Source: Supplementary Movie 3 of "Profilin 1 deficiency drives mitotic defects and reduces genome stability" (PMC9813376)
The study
The authors remove or reduce Profilin 1, a small actin-binding protein encoded by PFN1, in cultured human and mouse cells and in mice, and examine cell division and the genome.

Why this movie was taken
It is one of a set of matching recordings of wild-type, heterozygous and homozygous PFN1 knock-out cells. This one shows homozygous knock-out (PFN1-/-, made with CRISPR/Cas9) RPE1 cells, a human hTERT-immortalised retinal pigment epithelial line. The cells were synchronised at the G1/S boundary with thymidine and released; recording began about 2 h after release. Single panel, phase contrast in greyscale, 20x objective, with no fluorescent marker. Z-stacks of 10 planes, 3 µm apart, were taken every 2 min for about 17 h; playback is 10 time points per second, so file frames may repeat. The printed clock runs from 0 to 16:58:02 (h:min:s) and counts from the start of recording. Scale bar 50 µm.

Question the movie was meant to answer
How do cells without Profilin 1 behave after release from the block, and do they divide, when, and with what changes in shape?

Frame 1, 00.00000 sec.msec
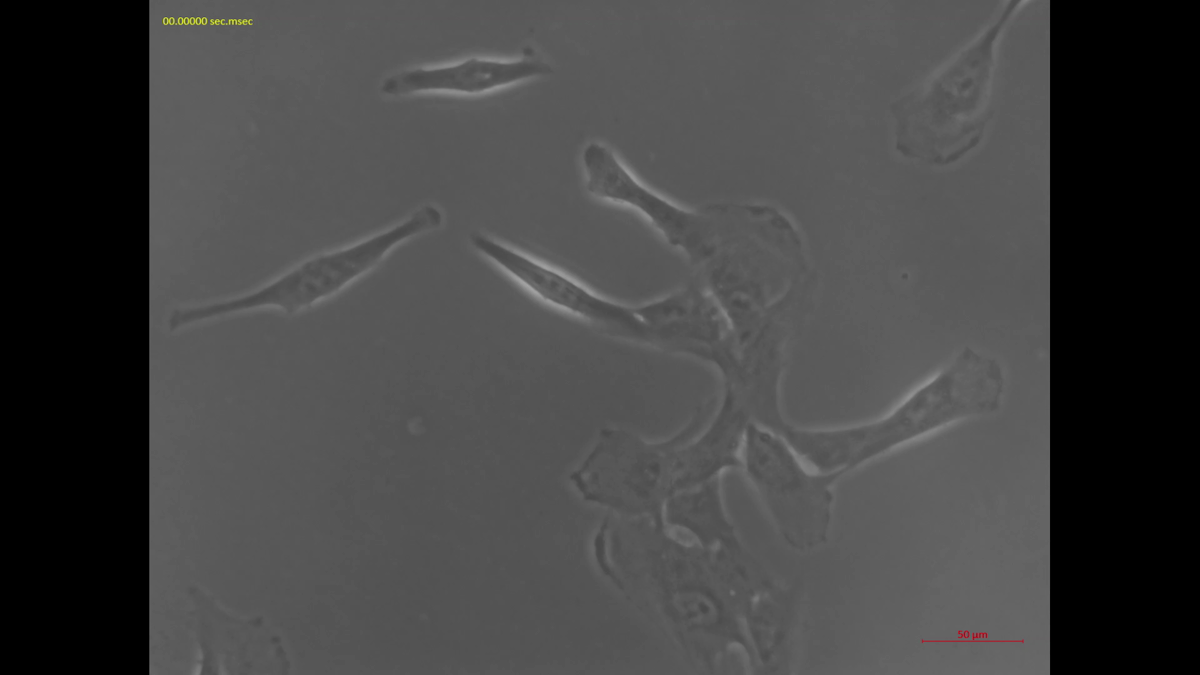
These are human RPE1 cells lacking Profilin 1, all in interphase and attached to the substrate: every cell is flat or elongated, and none is rounded and bright as a mitotic cell would be. That fits about 2 h after thymidine release, when most should be replicating DNA, although phase contrast cannot show S phase directly.

Profilin 1 binds actin monomers, promotes their exchange of ADP for ATP, and delivers them to growing barbed ends, especially those held by formins and Ena/VASP. A dividing cell normally relies on this supply repeatedly: it loosens its adhesions and stiffens its cortex to round up, builds a formin-dependent contractile ring, then respreads and severs the last bridge. The recording tests which of these steps survive without the protein.

Actin-based spreading is not abolished, since several cells extend broad, thin lamellae, including the fan-shaped cell at the top of the central cluster. Others are narrow spindles with blunt or slightly flared tips, thick enough to carry bright phase halos, and the clustered cells touch or overlap. Long, thin shapes could reflect weakened protrusion, but sparse RPE1 cells also elongate when migrating, so this frame alone cannot assign them to Profilin loss. Nuclei, where visible, appear intact with nucleoli.

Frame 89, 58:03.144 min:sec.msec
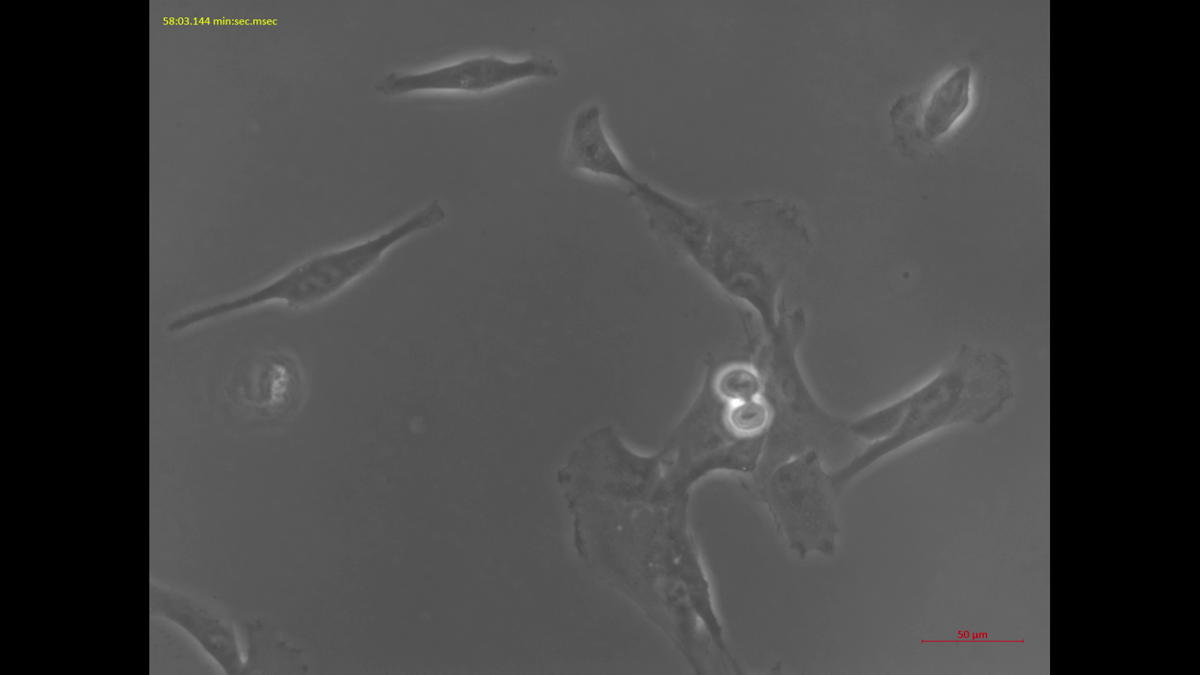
A cell lacking Profilin 1 has rounded up and cleaved, so its actomyosin cortex and contractile ring can still work. The spindle-shaped cell on the left of the cluster drew its body toward its neighbours, was rounding by about 30 min with one process still attached, and was a sphere by 40 min. It stayed round at 48 min, and by 58 min a deep furrow separates two similar-sized daughters, each with a dark bar that is probably its chromosome set. Taking roughly half an hour from rounding to furrowing, it shows no obvious mitotic arrest. Other profilins or profilin-independent actin assembly may suffice, but abscission and accurate segregation remain untested.

This is only about 3 h after release, early for a cell starting S phase, so it probably escaped the block; synchrony is incomplete.

The isolated cell at upper right has lost its long tail and thickened, which could be migratory retraction or early rounding. The two spindle cells at left remain in interphase.

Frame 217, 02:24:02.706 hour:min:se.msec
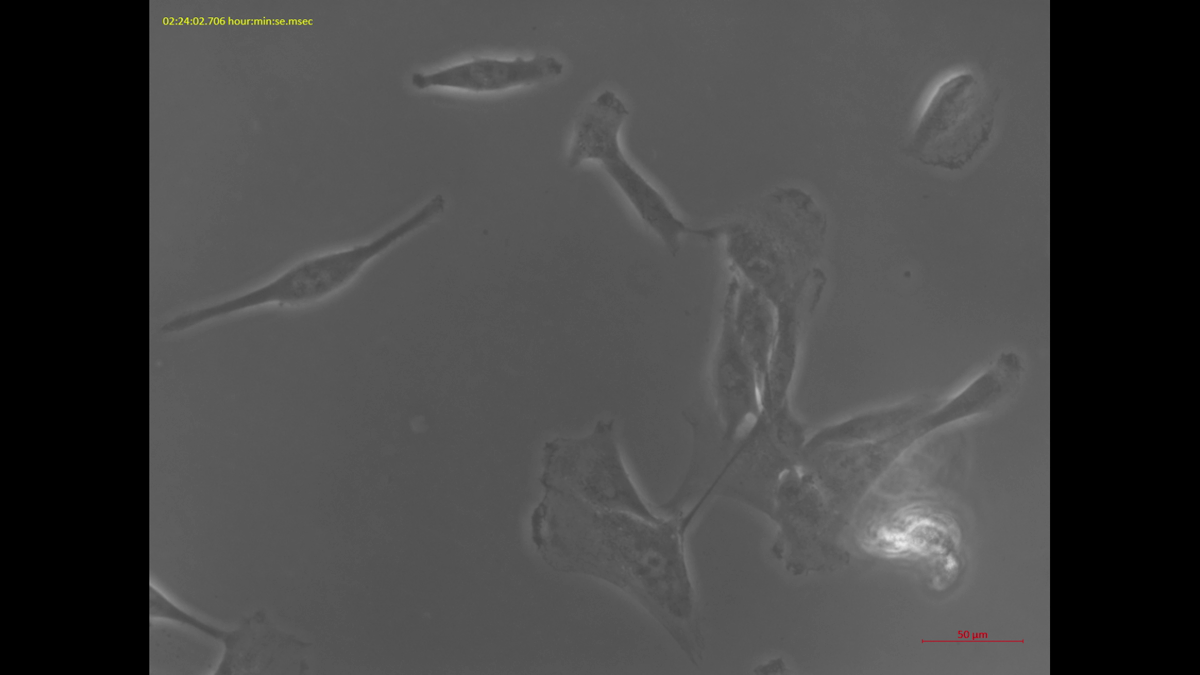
The dividing pair has left mitosis and respread, and its furrow probably held. By about 1 h 12 min the deep notch no longer showed from outside, but from 1 h 16 to 1 h 28 a bright line still separated two nuclei inside the compact oval, as expected for two daughters pressed together rather than one binucleate cell. By 1 h 28 min they had flattened, so adhesion and spreading recover within about half an hour of furrowing without Profilin 1. The upper daughter then stretched alongside a flat neighbour that had lain there all through the division, so the boundary now running down this patch is probably between those two. Whether a thin bridge still links the sisters cannot be seen.

Other cells keep migrating. The isolated cell re-elongated, then spread a broad, ruffled lamella, so its earlier thickening was not mitotic entry. At the top of the cluster, a flared cell and a narrow cell, at first linked by a thread that the narrow cell's own ruffling tip covered, closed up by 2:18 into one hammer-shaped profile. One connection to the lower cells has thinned to a taut strand, probably a retraction fibre or slow-releasing tail. No further cell has visibly rounded, which fits most having not yet reached mitosis.

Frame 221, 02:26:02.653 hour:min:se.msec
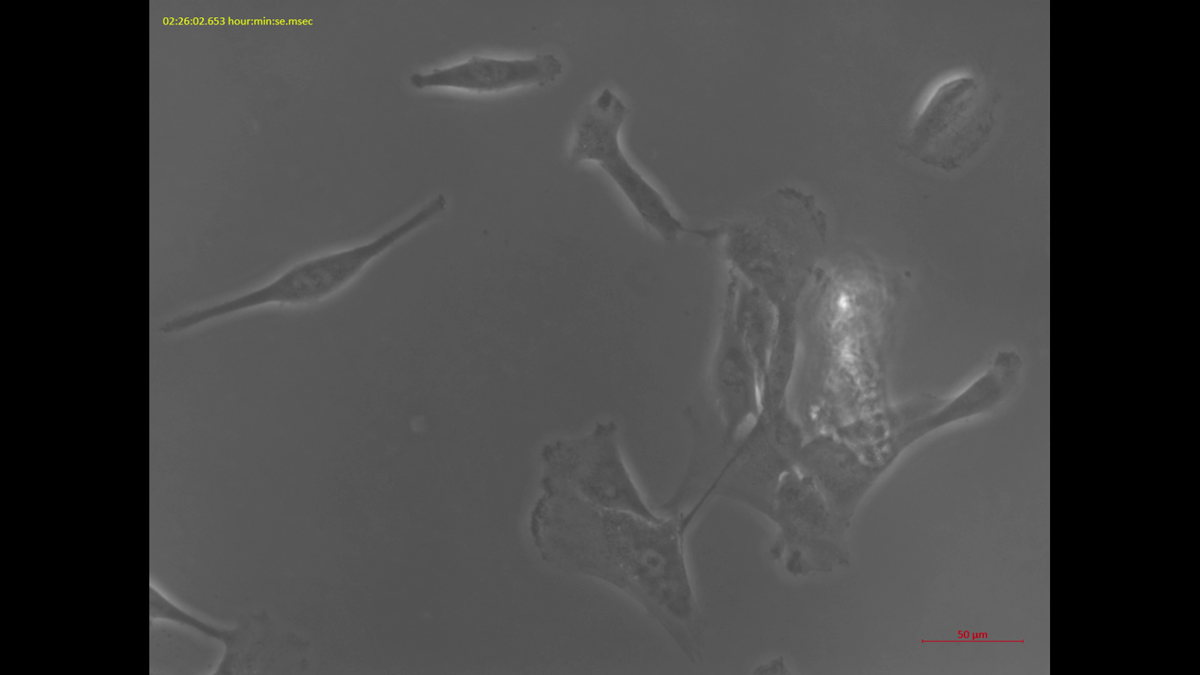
The cells barely changed over these two minutes: all those that can be seen remain spread or spindle-shaped, and none has rounded for mitosis. The bright, granular mass now over the right of the cluster is loose floating material, not a mitotic or blebbing cell. It travelled roughly 90 µm in one interval, whereas RPE1 cells typically crawl about a micrometre per minute or less, and it now hides part of the cells beneath it. It may be cell debris, but its origin cannot be read here.

The taut strand to the lower cells still holds, so their separation is slow and the adhesions at its ends have not let go. The fan-shaped cell keeps its broad lamella with dark, ruffle-like patches along its edge, consistent with continuing actin turnover without Profilin 1. The upper daughter of the earlier division stays flat between its neighbours, and whether it has been cut from its sister cannot be read.

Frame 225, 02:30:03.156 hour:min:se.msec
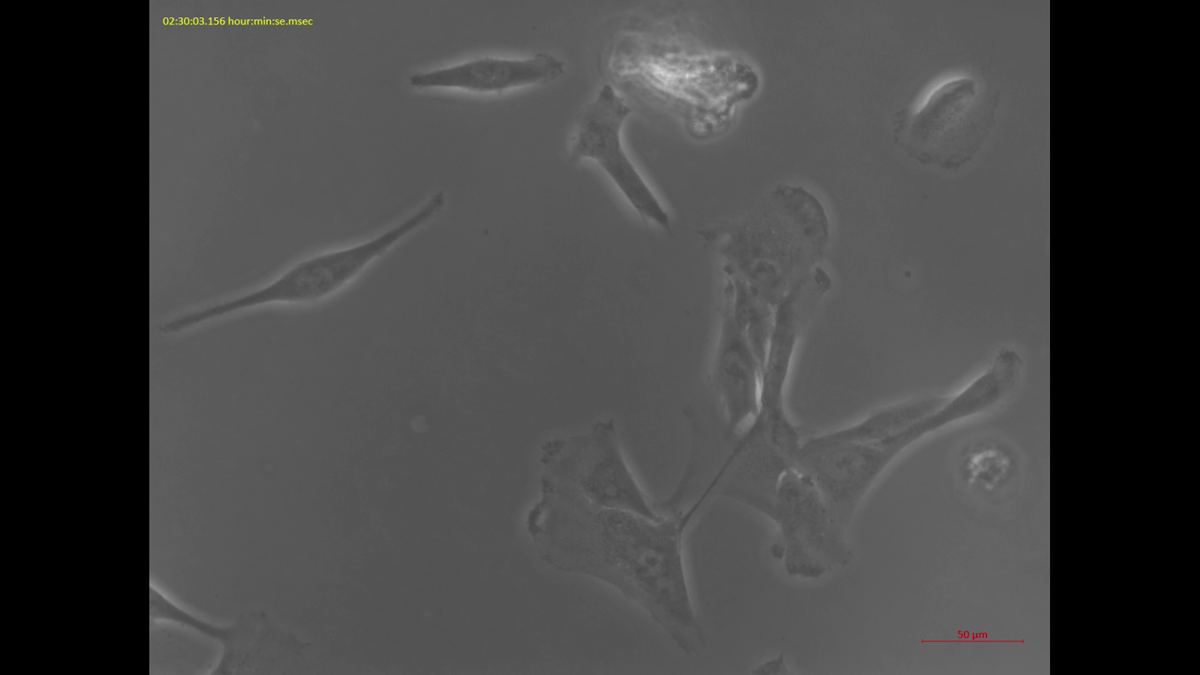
Two neighbouring cells have broken contact: the narrow end of the hammer-shaped profile at the top and the fan-shaped cell were joined by a thin strand, which had faded within two minutes and is now gone. Each side keeps a short pointed remnant facing the gap, and the narrow end has drawn back only a few micrometres. This is probably a migratory tail or cell–cell contact giving way under contractile tension. Neither cell was seen dividing here, so it is not evidence of abscission. The hammer shape is itself probably two cells, since its flared and narrow parts were distinct until about 2:14. The strand to the lower cells still holds.

Protrusion continues without Profilin 1: the fan-shaped cell's leading edge has filled out into a smoother arc with its dark ruffles rearranged, and the isolated cell has extended its thin lamella on the side facing the cluster.

With the floating mass drifted off, the cells beneath prove to be spread and in interphase. The small granular ball near them also drifts too fast for an attached cell, so it is not a mitosis.

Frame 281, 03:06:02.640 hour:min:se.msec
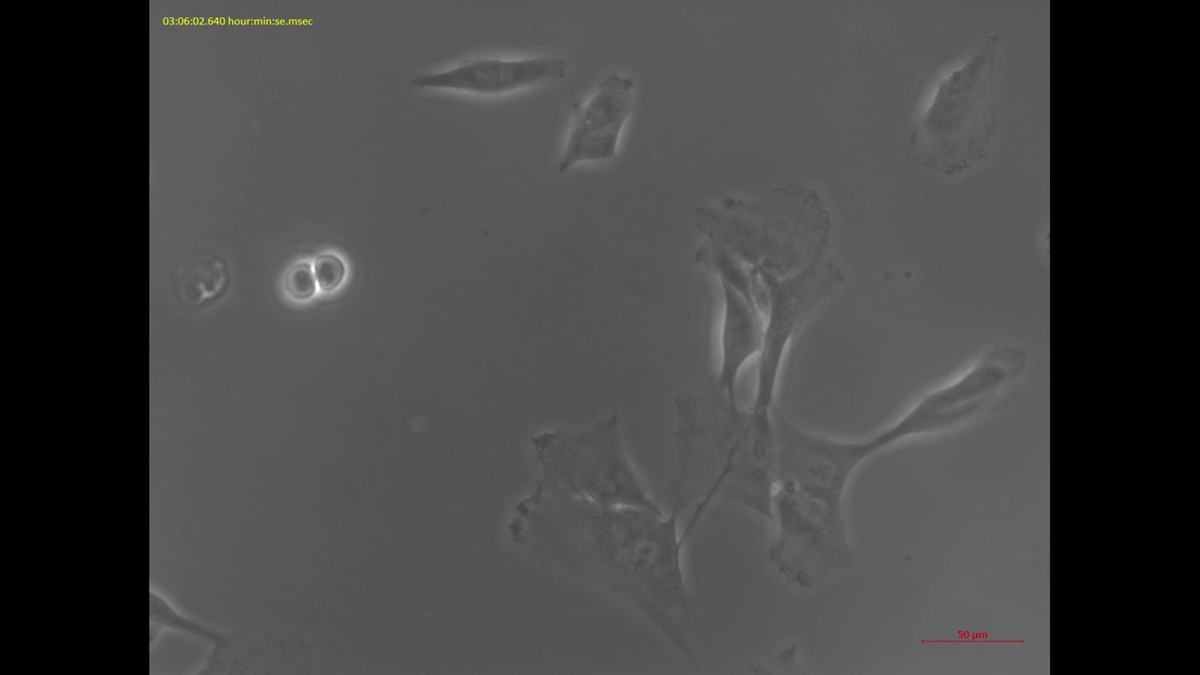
A second cell without Profilin 1 has gone from a long spindle to two daughters, so the first cleavage was not an isolated success. The longer spindle cell at left still held both processes at 2:36, had pulled most of them in by 2:42, and was round by 2:54. A dark band crossed it at 3:00, probably condensed chromosomes, and a deep furrow now separates similar-sized daughters, each with a dark mass. De-adhesion to furrowing took about 30 minutes or less, matching the first division and again showing no gross mitotic delay. The daughters lie roughly along the mother's former long axis, as expected if interphase shape guides the spindle. Abscission is still unseen, and the ring-shaped body nearby, absent six minutes earlier, is probably floating material.

The hammer-shaped profile snapped in its narrow end by 2:42 but stayed flat, so this was migratory contraction. Beneath the fan-shaped cell, a widening gap opens beside the flat cell that lay next to the first division; where the two earlier daughters now sit under the fan-shaped cell cannot be followed with confidence.

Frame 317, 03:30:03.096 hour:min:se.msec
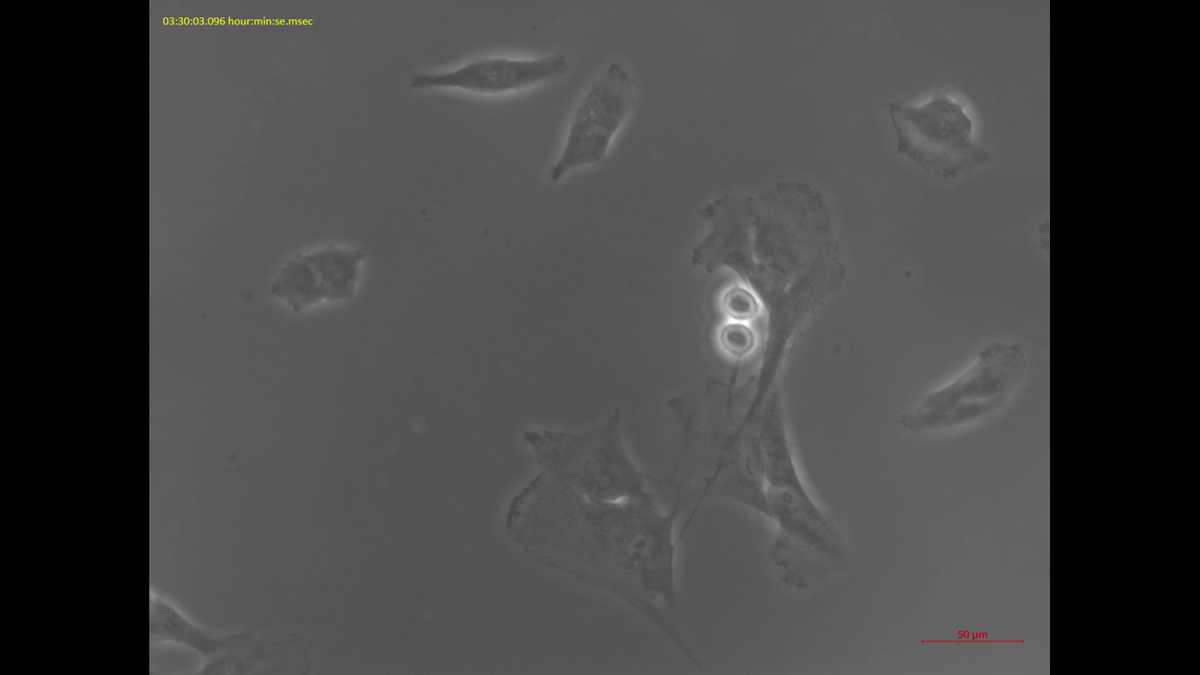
A third cell without Profilin 1 has rounded and cleaved: the left-hand cell beneath the fan-shaped one. It began drawing in its body around 3:10, was round or oval by 3:18–3:22, and by 3:30 is deeply furrowed into two similar-sized daughters, each with a dark mass, probably chromosomes. A thin fibre still ties the lower daughter to the cells below. The daughters again lie along the mother's former axis, probably because retained adhesions help orient the spindle. This mother appears to be the flat cell that lay beside the first mitotic cell, not one of the first daughters, which could hardly have divided again so soon.

The second pair has respread within 24 minutes of furrowing. Its cleft remained clear until about 3:18, and a faint boundary persists, favouring two cells, but abscission remains unresolved.

The elongated body at right drew its tail to a thread that broke by 3:26; both ends retracted, consistent with contractile migration. Two dark streaks now lie side by side within it, so it is probably two interphase cells pressed together. The isolated upper-right cell has compacted and thickened, possibly early rounding or another tail retraction.

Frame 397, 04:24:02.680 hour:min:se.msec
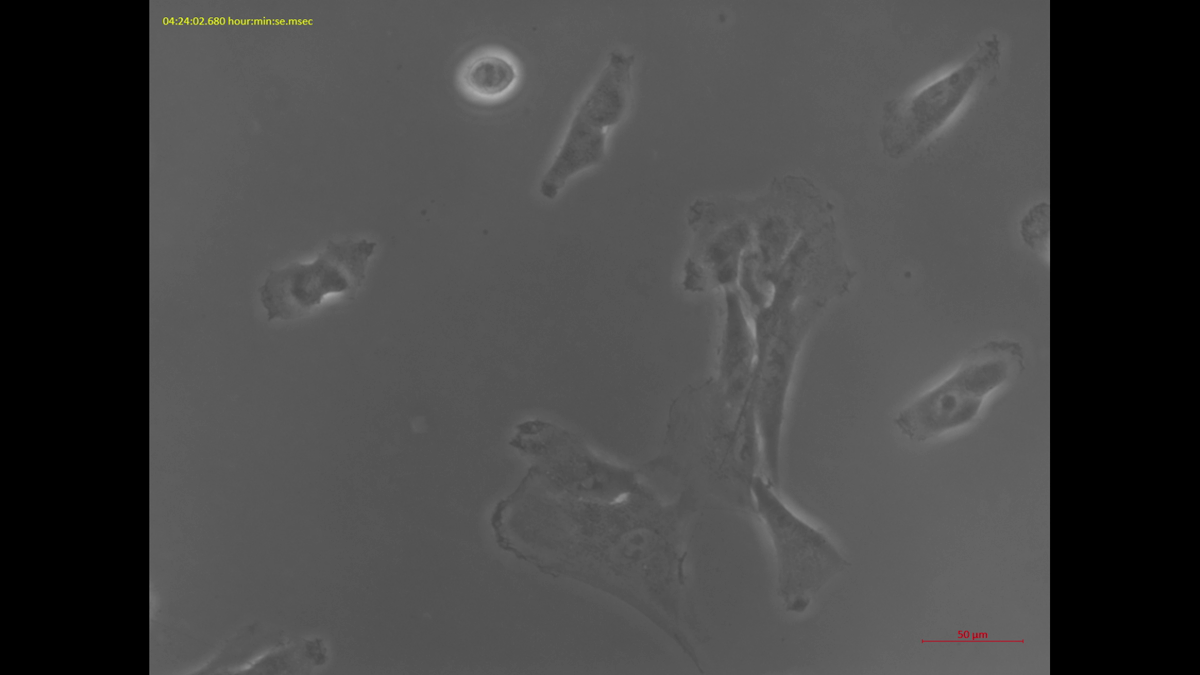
A fourth cell without Profilin 1 has rounded for mitosis: the upper spindle cell at left. It thinned one process by 3:58 but was still spindle-shaped at 4:06. By 4:16 it was a bright oval, so de-adhesion and cortical contraction took ten minutes or less. It is still unfurrowed, and the dark material inside is probably condensed chromosomes whose arrangement phase contrast does not resolve.

The third pair kept a sharp cleft at 3:40, while the lower daughter spread downward, probably along the retained fibre. By 3:48 the cleft no longer showed, and a narrow body now lies under the fan-shaped cell. Tightly apposed daughters or a regressed furrow could explain this, so abscission is unproven.

In the second pair, a bright notch now indents one edge, which could mark a boundary between two daughters or a bend in a single cell. The elongated body at right showed two rounded bodies side by side by 4:10, and its outline is now bilobed, supporting two interphase cells in contact. The isolated upper-right cell flattened by 3:40 and then re-elongated, so its compaction was not mitotic entry.

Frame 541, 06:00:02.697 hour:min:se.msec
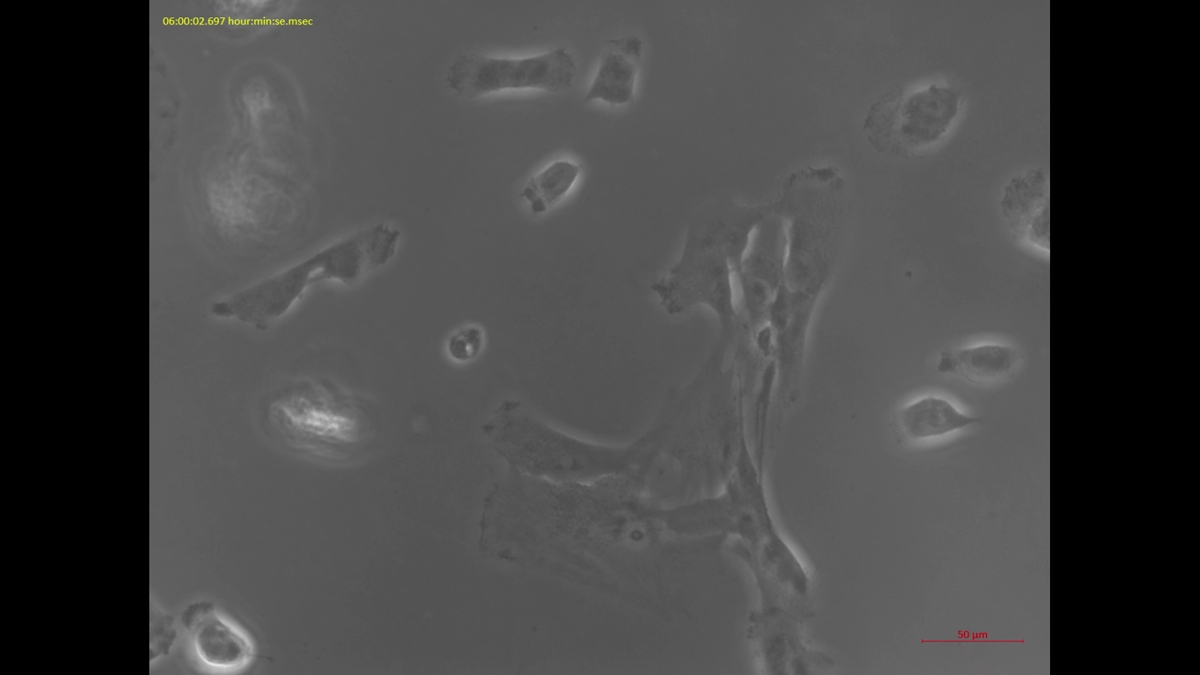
Two more cleavages without Profilin 1 fall in this interval. The fourth mitotic cell was cleft by 4:32 and respread by 4:48, about 15 minutes later; it remains one elongated profile, with dark lobes in line. At the lower-left field edge, a round cell pressed beneath a flat one was partly in view from about 4:52, and at 5:28 a bright cleft divides it into two rounded daughters. The group then drew together into the bright, rounded outline seen now, so the fate of that furrow is hidden.

Two flat bodies have also pulled apart. The notched body beside the fourth cell thinned at its waist by 4:56, held a narrow bridge until 5:20 and was parted by 5:28. The one at right constricted from 4:40, kept a bridge to about 5:30 and had split by 5:44. Neither rounded or furrowed in view, and each was already two apposed bodies hours before: flared and narrow cells at the top, parallel cells at right. They are therefore better read as interphase neighbours parting under opposing traction than as completed divisions.

The second pair is stretching over a narrowing waist, with two dark lobes but no break. The upper-right cell rounded almost fully at 4:40–4:44, with what looks like a nucleus still visible, and respread by 5:00, so it did not divide.

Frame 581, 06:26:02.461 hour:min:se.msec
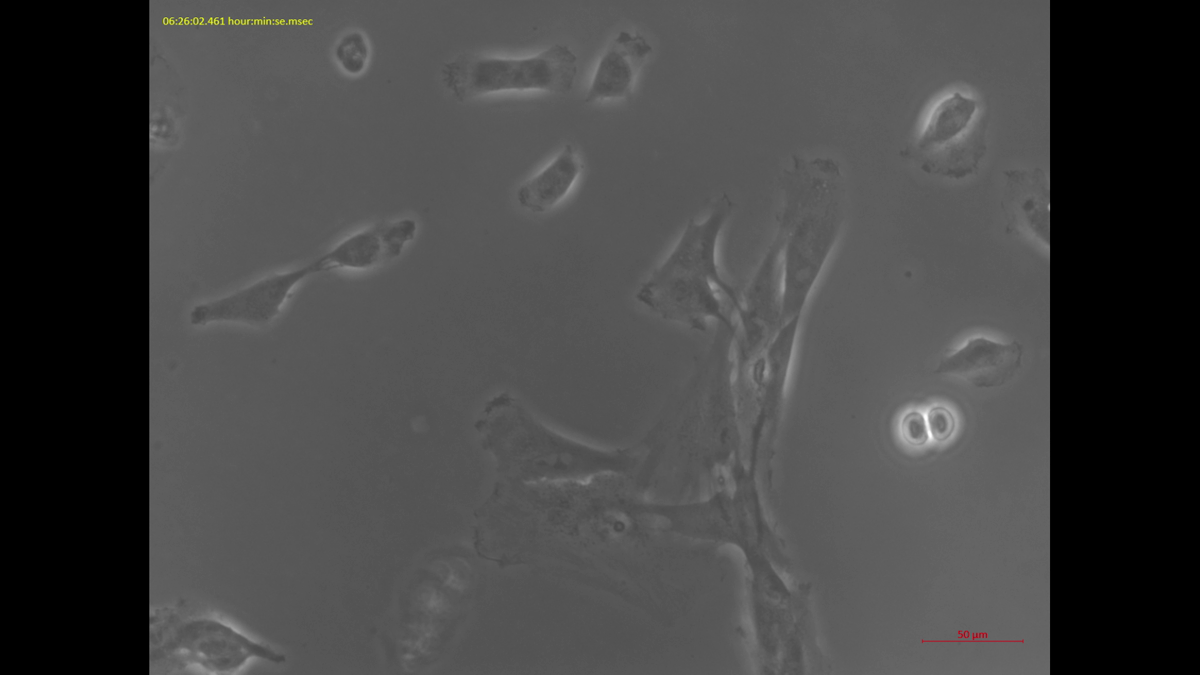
A sixth cell lacking Profilin 1 has divided: the tailed cell at right shortened by 6:04, was a sphere by 6:08 and stayed round until 6:22, when a dark bar crossed it, probably the metaphase plate. Four minutes later a sharp cleft parts two similar-sized daughters. That is about 20 minutes from rounding to cleavage, with a fast final furrow, so contractile-ring assembly is again not visibly limiting. The mother is one of the two bodies that parted at right by 5:44, which fits that parting being between interphase neighbours.

The second pair, at left, has stretched its waist into a thin bridge of fine strands. Opposing traction from the ruffling outer ends probably draws it out, but it still holds over three hours after furrowing, so separation appears slow or incomplete. A midbody cannot be identified.

The group at the lower-left edge flattened by 6:16. Individual daughters of the 5:28 cleavage are not distinguishable there, so I cannot say whether they stayed separate. The fan-shaped cell has pulled in its lamella, opening a gap beside its neighbour.

